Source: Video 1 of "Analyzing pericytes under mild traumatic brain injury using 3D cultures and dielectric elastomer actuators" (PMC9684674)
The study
The authors build a cell injury device from a dielectric elastomer actuator, a thin prestretched silicone membrane between compliant carbon electrodes, and use it to mechanically load primary human brain pericytes, cultured from epilepsy surgery tissue, as an in vitro model of mild traumatic brain injury.

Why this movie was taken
It records the stretching assay. After a title card with the setup and drive signal, a live microscope camera views the transparent centre of the active zone, where pericytes were plated in diluted Matrigel. No fluorescent marker is mentioned. The large black areas are presumably the opaque carbon electrodes. The protocol is a square-wave voltage (about 2 kV on the title card), 1 Hz, 50 cycles, set for a nominal 20% uniaxial strain. It is unsure whether all cycles are shown or whether playback is real time. A scale bar is present but its value is not legible; no clock is visible in the frames supplied.

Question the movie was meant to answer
How do the membrane and the attached culture move when the voltage is switched, in which direction, and how uniformly?

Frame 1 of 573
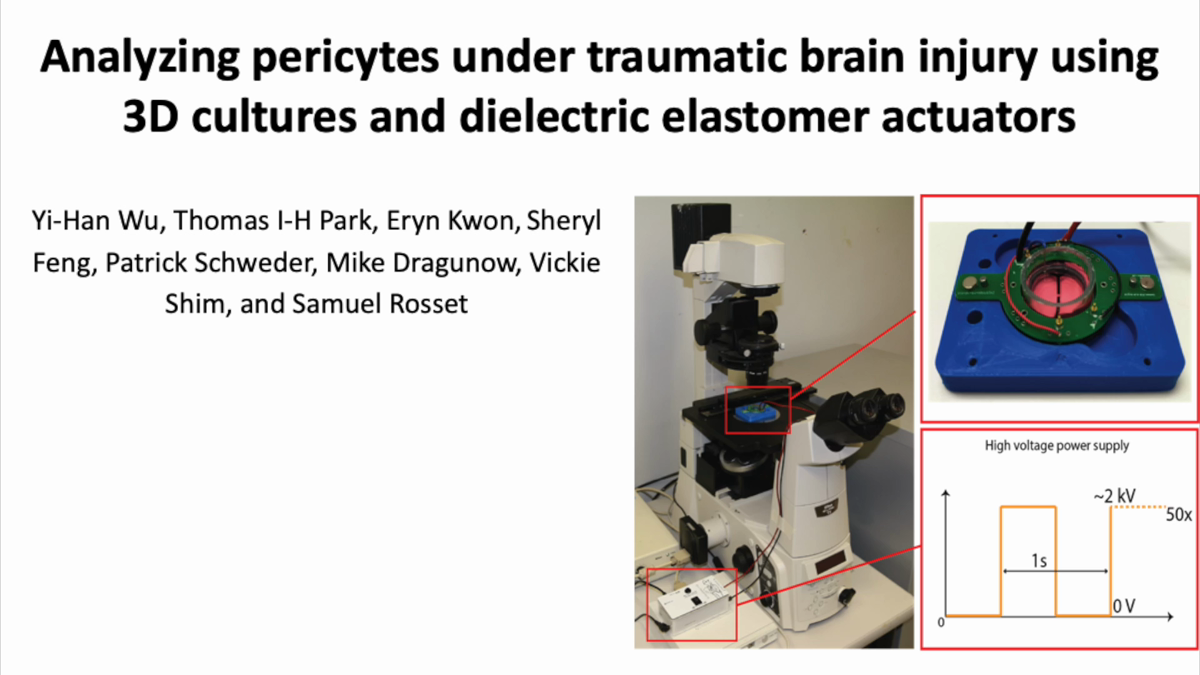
Brain pericytes are the contractile cells that wrap capillaries inside the vessel's basement membrane, where they help maintain the blood-brain barrier, influence capillary calibre and respond to inflammation. A head impact strains the vessel wall, so these cells are deformed along with their matrix. Here primary human pericytes sit in diluted Matrigel, a laminin- and collagen IV-rich gel resembling basement membrane, on a thin silicone membrane. Strain in the silicone should reach them through the gel and their integrin adhesions, then pass to the actin cytoskeleton, and possibly to stretch-sensitive channels and the nucleus.

Voltage makes the opposed electrodes attract, squeezing the soft membrane thinner so that it spreads in plane; prestretch favours one direction. When the charge is removed, elasticity should restore it. The drawn square wave alternates between 0 and about 2 kV once per second for 50 cycles, so each switch should load or release the culture abruptly. The movie asks which way the cell-bearing window moves, and how evenly.

This opening card shows only the medium-filled culture well, its place on an inverted microscope and the drive signal. No pericytes or deformation are visible yet, so the cells' shape, attachment and health before loading remain unknown.

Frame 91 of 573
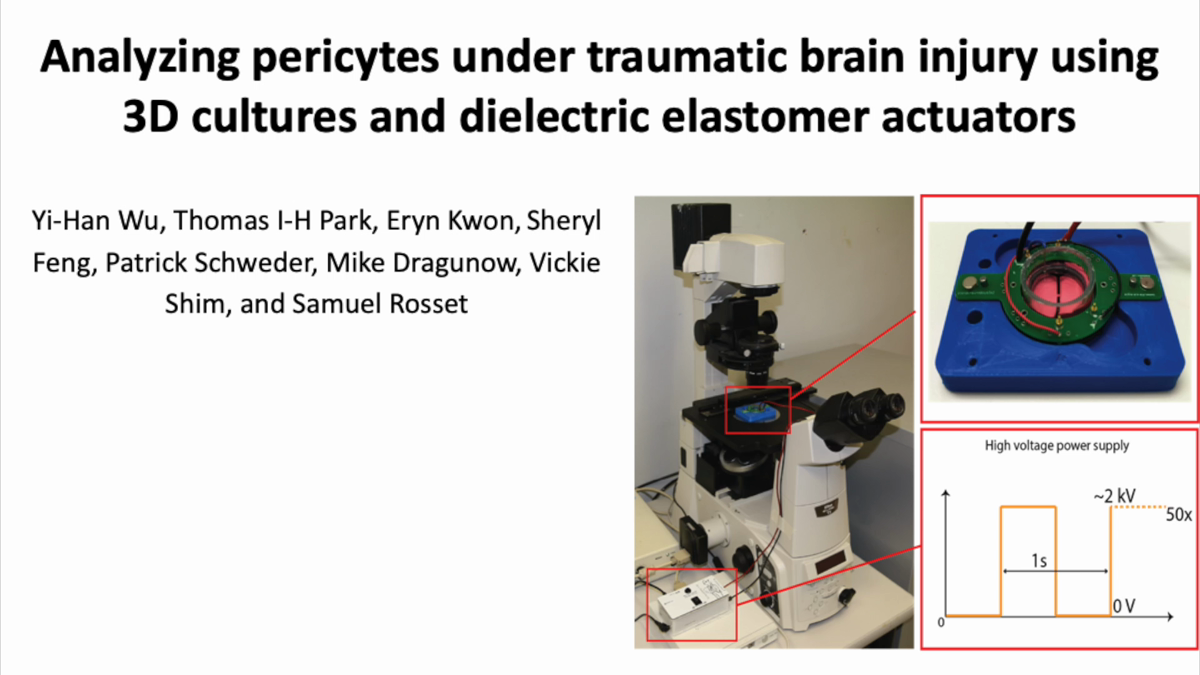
The pericytes are still out of view: the title card is unchanged throughout, so this interval shows neither loading nor a resting baseline for the culture, and these frames cannot be counted as stimulus time.

The drawn signal does set out what the cells should meet. The voltage is on for roughly half of each one-second period, so each pericyte would be stretched abruptly, held for about half a second and then released, with 50 cycles taking about 50 seconds. Real head impacts generally strain tissue over milliseconds to tens of milliseconds, so the fast switching edges are probably the most impact-like part, while the holds and repeats add sustained and cumulative load. Over so short a time, passive deformation of membrane, gel and cells should dominate; inflammatory or gene-expression responses would need hours and would not be expected in the stretching footage.

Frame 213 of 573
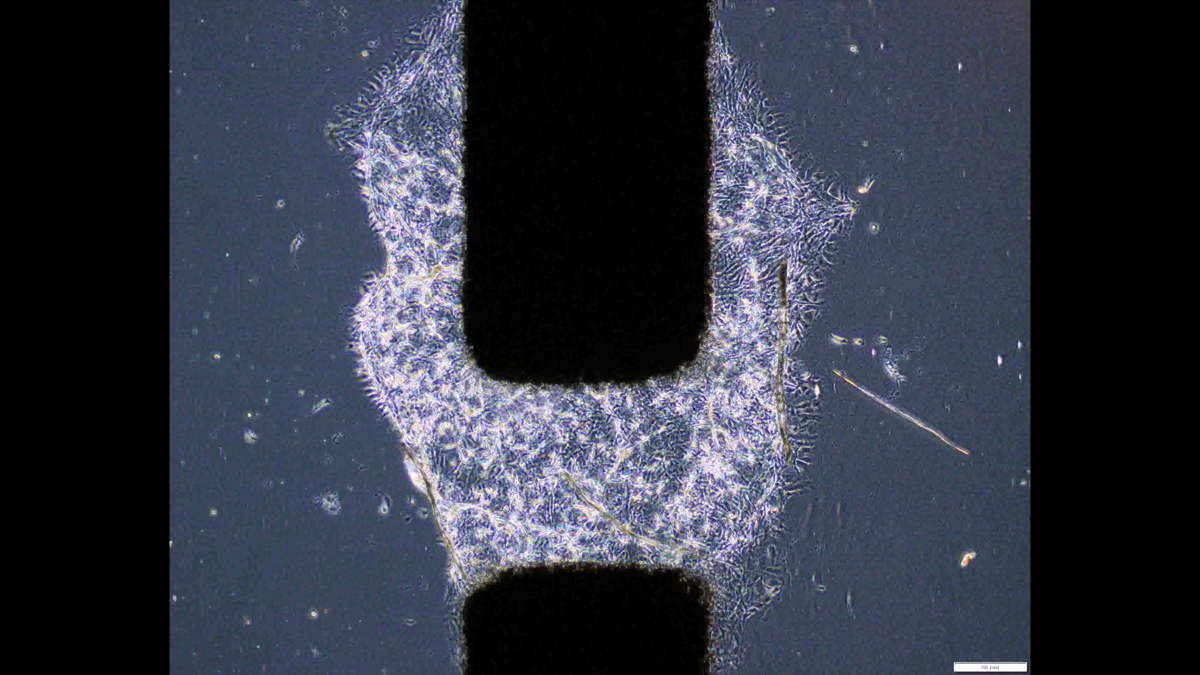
The pericytes come into view as a dense, attached network that fills the transparent gap between the electrode ends and continues along their flanks. Spindle-shaped cells cross and overlap, and those at the margin point outward onto nearly bare silicone. This suggests they have spread and are moving out from the plated Matrigel patch, though one frame cannot show migration. The phase-bright clumps could be thick, overlapping cells or rounded, weakly attached ones, so they are not evidence of injury.

The intervening diagram puts the strain across the line joining the electrodes. The gap is not squeezed directly, so its cells should be pulled sideways as the membrane under both electrodes widens. Pericytes just beside the electrodes may instead be pushed or compressed, and any over the opaque carbon are hidden, so the dose probably varies across the patch. The voltage state is unknown here, and no stretch can yet be judged.

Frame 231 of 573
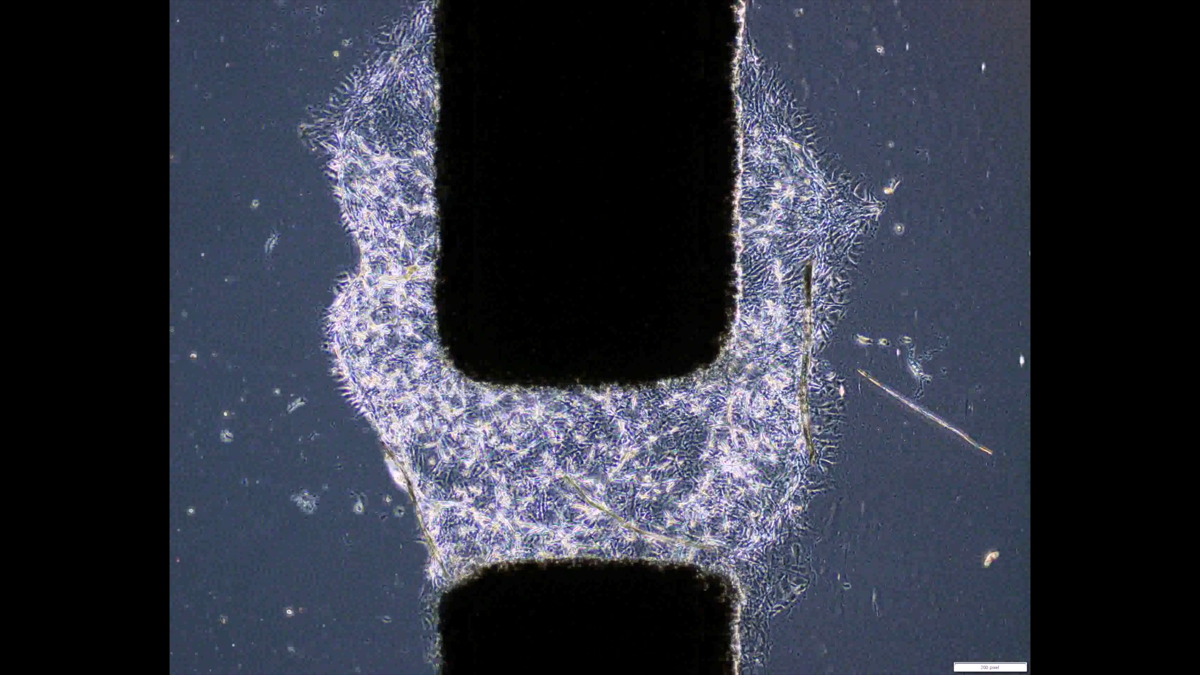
The pericytes take their first visible stretch: those in the gap are pulled apart sideways, away from a nearly stationary midline, as voltage squeezes the membrane thinner and the electrodes widen by about 21%. The gap narrows only about 3% along the line joining the electrodes, so the load is nearly uniaxial. Almost all of it arrives between frames 220 and 221 and is then held with slight further widening, probably viscoelastic creep in the silicone.

That abruptness points to passive deformation, not active crawling or contraction. The load is not quite symmetric. Gap cells on the side of the loose bare-membrane fibre are stretched by about 18%, those in the opposite half by about 14–15%, and cells near that opposite margin travel roughly an eighth less than their mirror-image neighbours, although bare silicone moves equally on both sides. The gel or adhesions there probably transmit strain less firmly, though a thicker layer shearing over the membrane would look the same.

My earlier suggestion that flank cells might be compressed needs tempering: those bands mostly shift outward with little change in width.

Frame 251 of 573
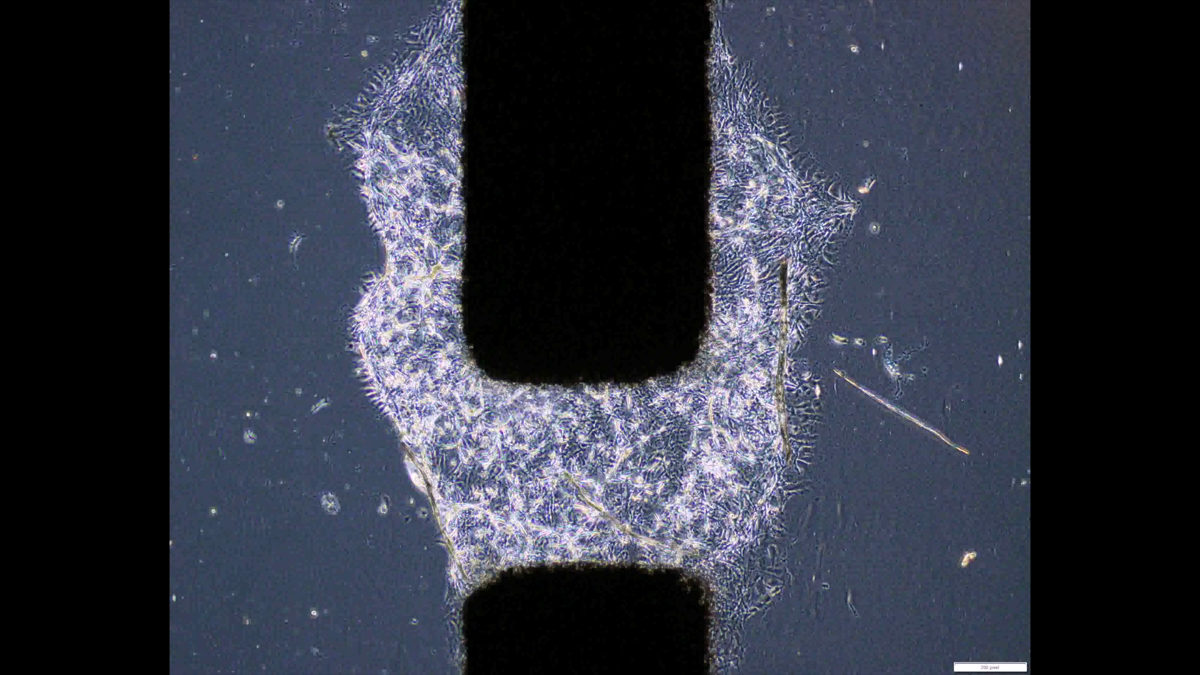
The pericytes are released, stretched again and released once more, each time following the membrane's abrupt switch. Across the gap they recoil toward the midline by frame 234, stay relaxed through 238, are pulled outward by 241, held through 248, and back in by 251. The electrodes, about 22% wider when loaded, return to nearly the same width at both releases. The silicone's elasticity probably drives the recoil once the charge drains, with the cells and gel carried passively. The slight widening during the hold recurs, which supports creep that is largely recovered on release.

The same clumps and margin cells return to their places, and spindle cells keep their arrangement, so attachment appears to survive these cycles. Elastic return of the network does not rule out membrane leak or cytoskeletal damage, which would need other assays.

One cycle spans about 20 frames, roughly half of it loaded, so the remaining footage at this pace would hold only about 16 more cycles, well short of 50.

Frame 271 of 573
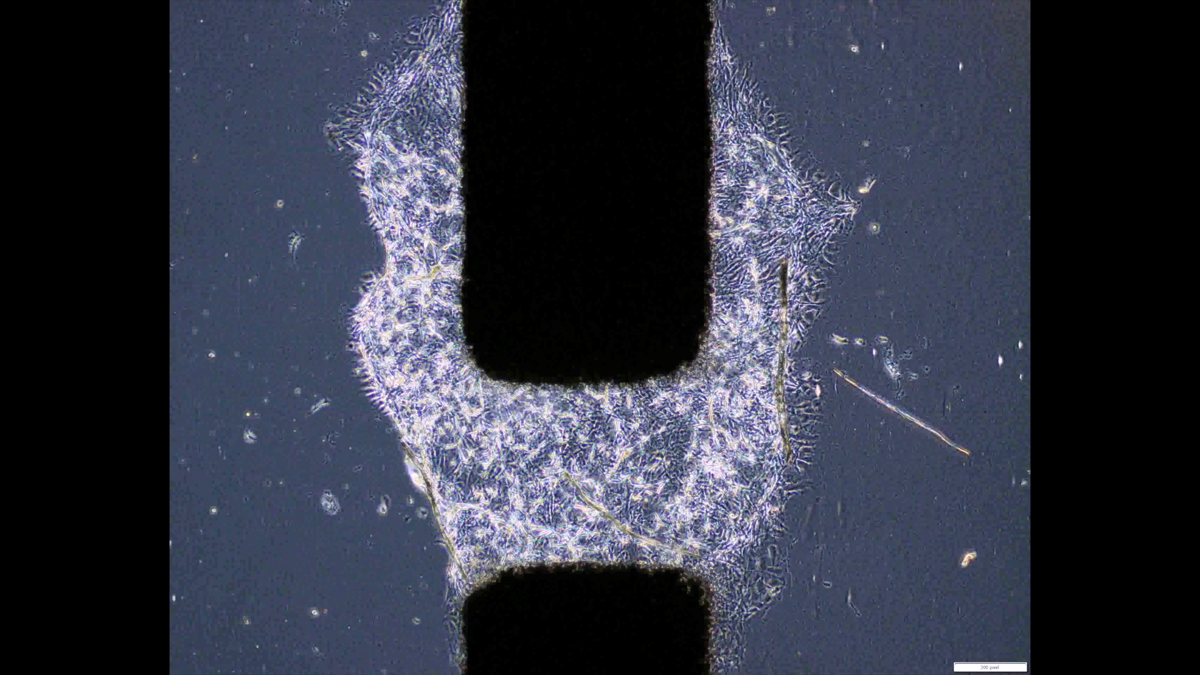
The pericytes go through a third stretch and release, with no sign yet that the culture is responding actively. They stay relaxed through frame 258, are pulled outward by 261, held through 268 and back by 271. The electrodes again widen by roughly a fifth, with most of the widening done by 261, so this load closely repeats the earlier ones.

The patch outline and its spindle cells at 271 match those at 251. Gel and adhesions therefore show no visible slippage or lasting slack over this cycle. Pericytes can contract, but in other work they generally do so over seconds to minutes; any such tension would also be hard to see against the stiffer silicone.

The dose remains uneven. Gap cells are elongated sideways, while flank bands and fibres on the bare membrane move outward by nearly the electrode edge's displacement with little change in width or length. Marginal cells are thus mostly carried along, and averaging the whole patch would probably blend strongly and weakly strained pericytes.

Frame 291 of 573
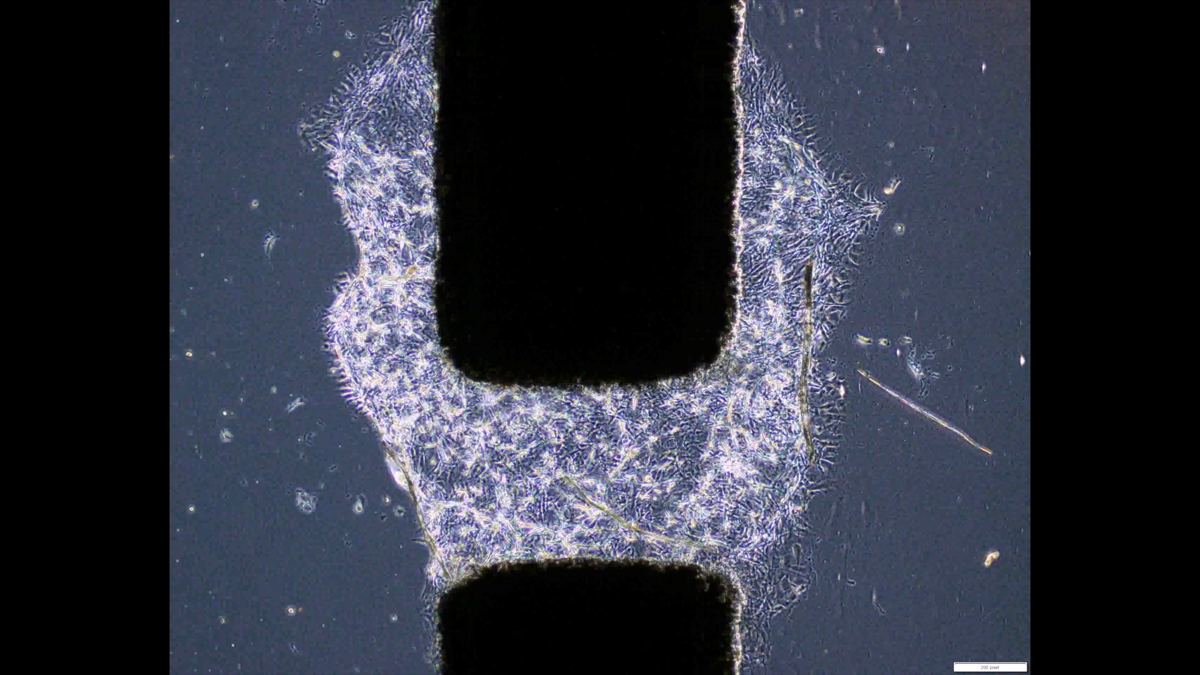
The pericytes in the gap take a fourth stretch and are still loaded when the interval ends. They lie relaxed through frame 278, are pulled outward by 281, and stay extended to 291 with a little further creep. The electrodes end about 21% wider and the gap about 3% shorter, closely repeating earlier cycles.

Within the gap the load is even only in part. From the midline to the electrode corner on the side of the loose bare-membrane fibre, cells move outward in proportion to their distance, so strain there is nearly uniform at about 18%. In the opposite half, outward motion levels off toward the margin, and cells beside the fibre lying along that edge still travel about a seventh less than their mirror-image neighbours. Looser attachment or a thicker, shearing layer could both explain it.

Individual cells also differ by orientation. Spindles lying along the stretch should be lengthened most, while those across it should be mainly widened and slightly shortened, so actin bundles and adhesions probably carry different tension from cell to cell. The network remains continuous, and flank bands are mostly carried outward.

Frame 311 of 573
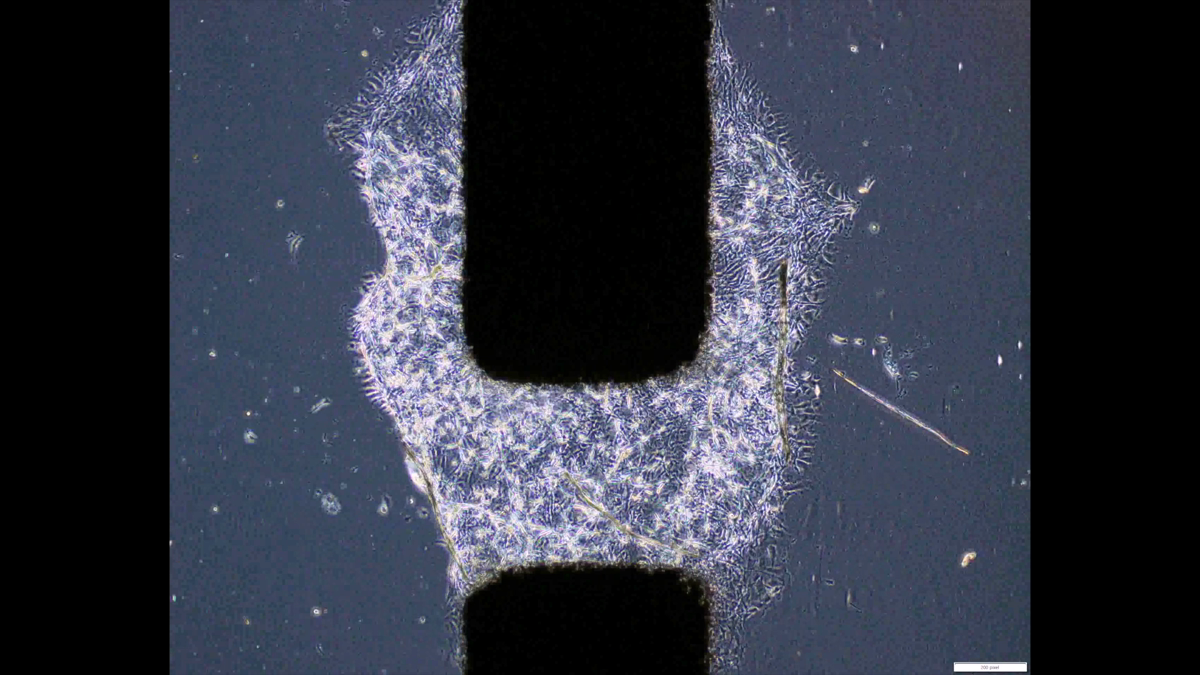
The gap pericytes recoil, rest briefly and take a fifth stretch before being released again. They are back near the midline by frame 294, pulled outward by 301, held through 308 with slight slowing creep, and returned by 311. The loaded electrodes are again about 21% wider.

On the side of the loose bare-membrane fibre the spindle network returns with no visible slack, as expected if cells and gel recover elastically. In the opposite half the gap cells receive about 14% strain against 18%, slightly less than in the first cycle. Bare silicone beside that margin moves as far as before, so the loss probably arises in the gel or adhesions.

If one cycle really lasts a second, each switch takes no more than about 150 ms, a strain rate of at least roughly 1.5 per second. That is only a lower bound, and impact rates are often estimated at tens per second.

Flank pericytes may be squeezed very slightly, because tissue beside the electrode is displaced a little more than bare silicone farther out. The difference is about 1–2% over most of the band, near the measurement limit.

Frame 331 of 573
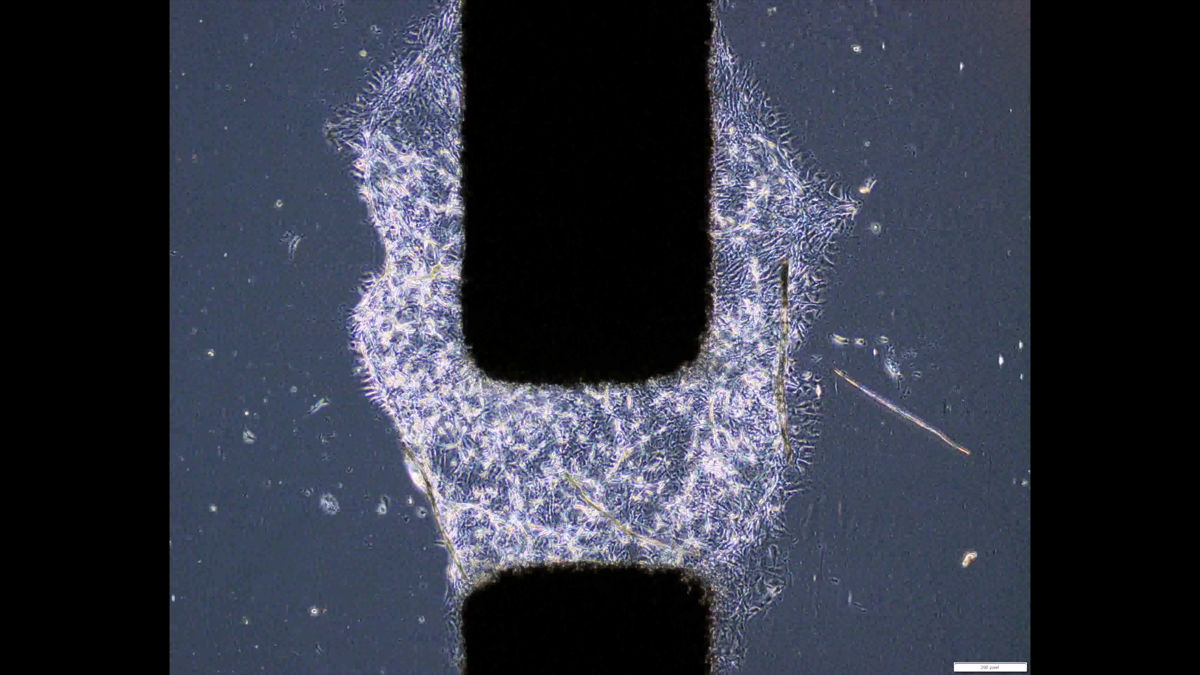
The pericytes in the gap pass through a sixth stretch and release. They lie relaxed through frame 318, are drawn outward by 321, extend a little further through 328 and are back near rest by 331. The electrodes reach about 18% widening at the first loaded view, then creep to roughly 21%, so the late hold adds a small, slower strain after the abrupt pull.

Recoil is not quite complete at 331: the electrode edges, patch and bare-membrane landmarks on both sides sit very slightly farther out than at 311, a residual of about 1%. Because unoccupied silicone shares the offset, the lag probably belongs to the membrane, either as a viscoelastic tail or because this view falls sooner after switch-off. The next rest should show whether it is recovered.

Cells near the margin opposite the loose bare-membrane fibre now travel about a fifth less than their mirror-image neighbours, a larger shortfall than at the start. That is probably gel or adhesions beginning to yield locally, although the network remains continuous and nothing suggests an active response.

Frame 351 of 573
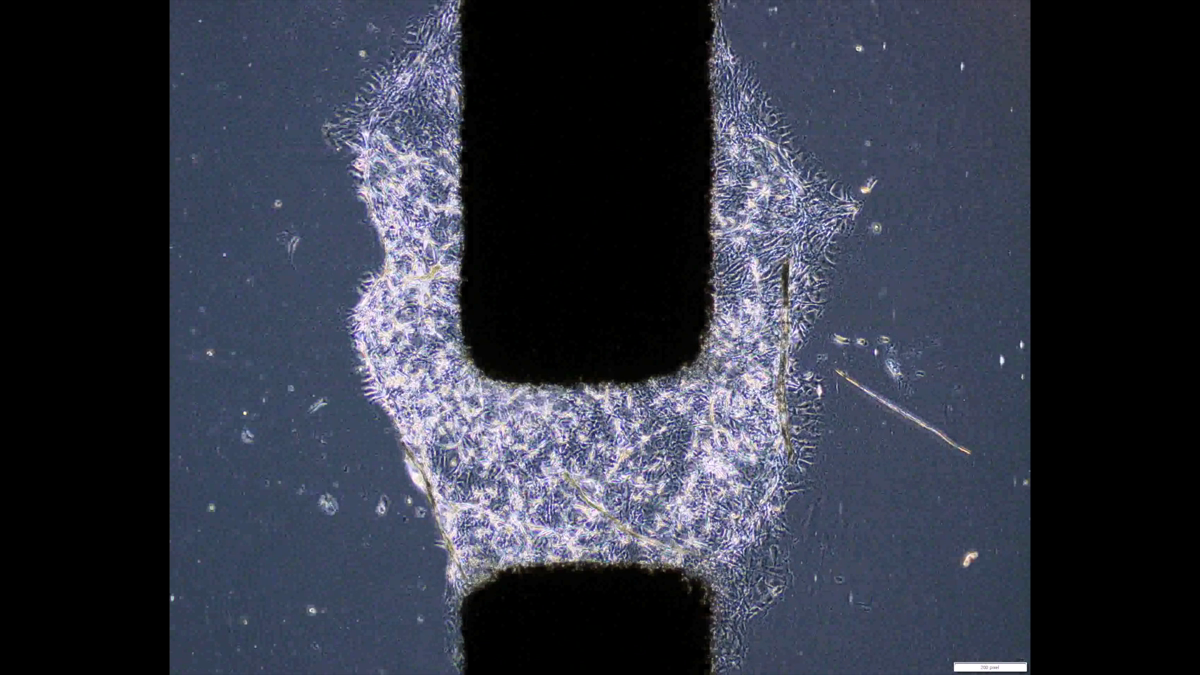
The pericytes are stretched and released a seventh time, and one margin of the culture begins to part from the membrane's motion. The small residual at 331 is temporary: with the voltage off, the electrodes settle inward by about another 1% by 334–338, so the silicone itself recovers almost fully before the next load. The gap cells are pulled outward by 341, creep slightly to about 21% electrode widening by 348, and are nearly back by 351, where a similar small tail recurs.

Along the margin opposite the loose bare-membrane fibre, cells no longer share that full recovery. They rest about a tenth of a stroke inward of their starting place relative to the bare silicone beside them, and gap strain in that half is now about 12–13%, against 17–18% in the other. Cells displaced relative to silicone point to slipping adhesions or yielding gel, not to the membrane.

Elsewhere each pericyte meets a fresh, abrupt stretch from nearly the same resting length. In other cells, channels such as Piezo1 open within milliseconds and then inactivate, so the repeated onsets could act as separate stimuli, but nothing here reports channel activity or calcium.

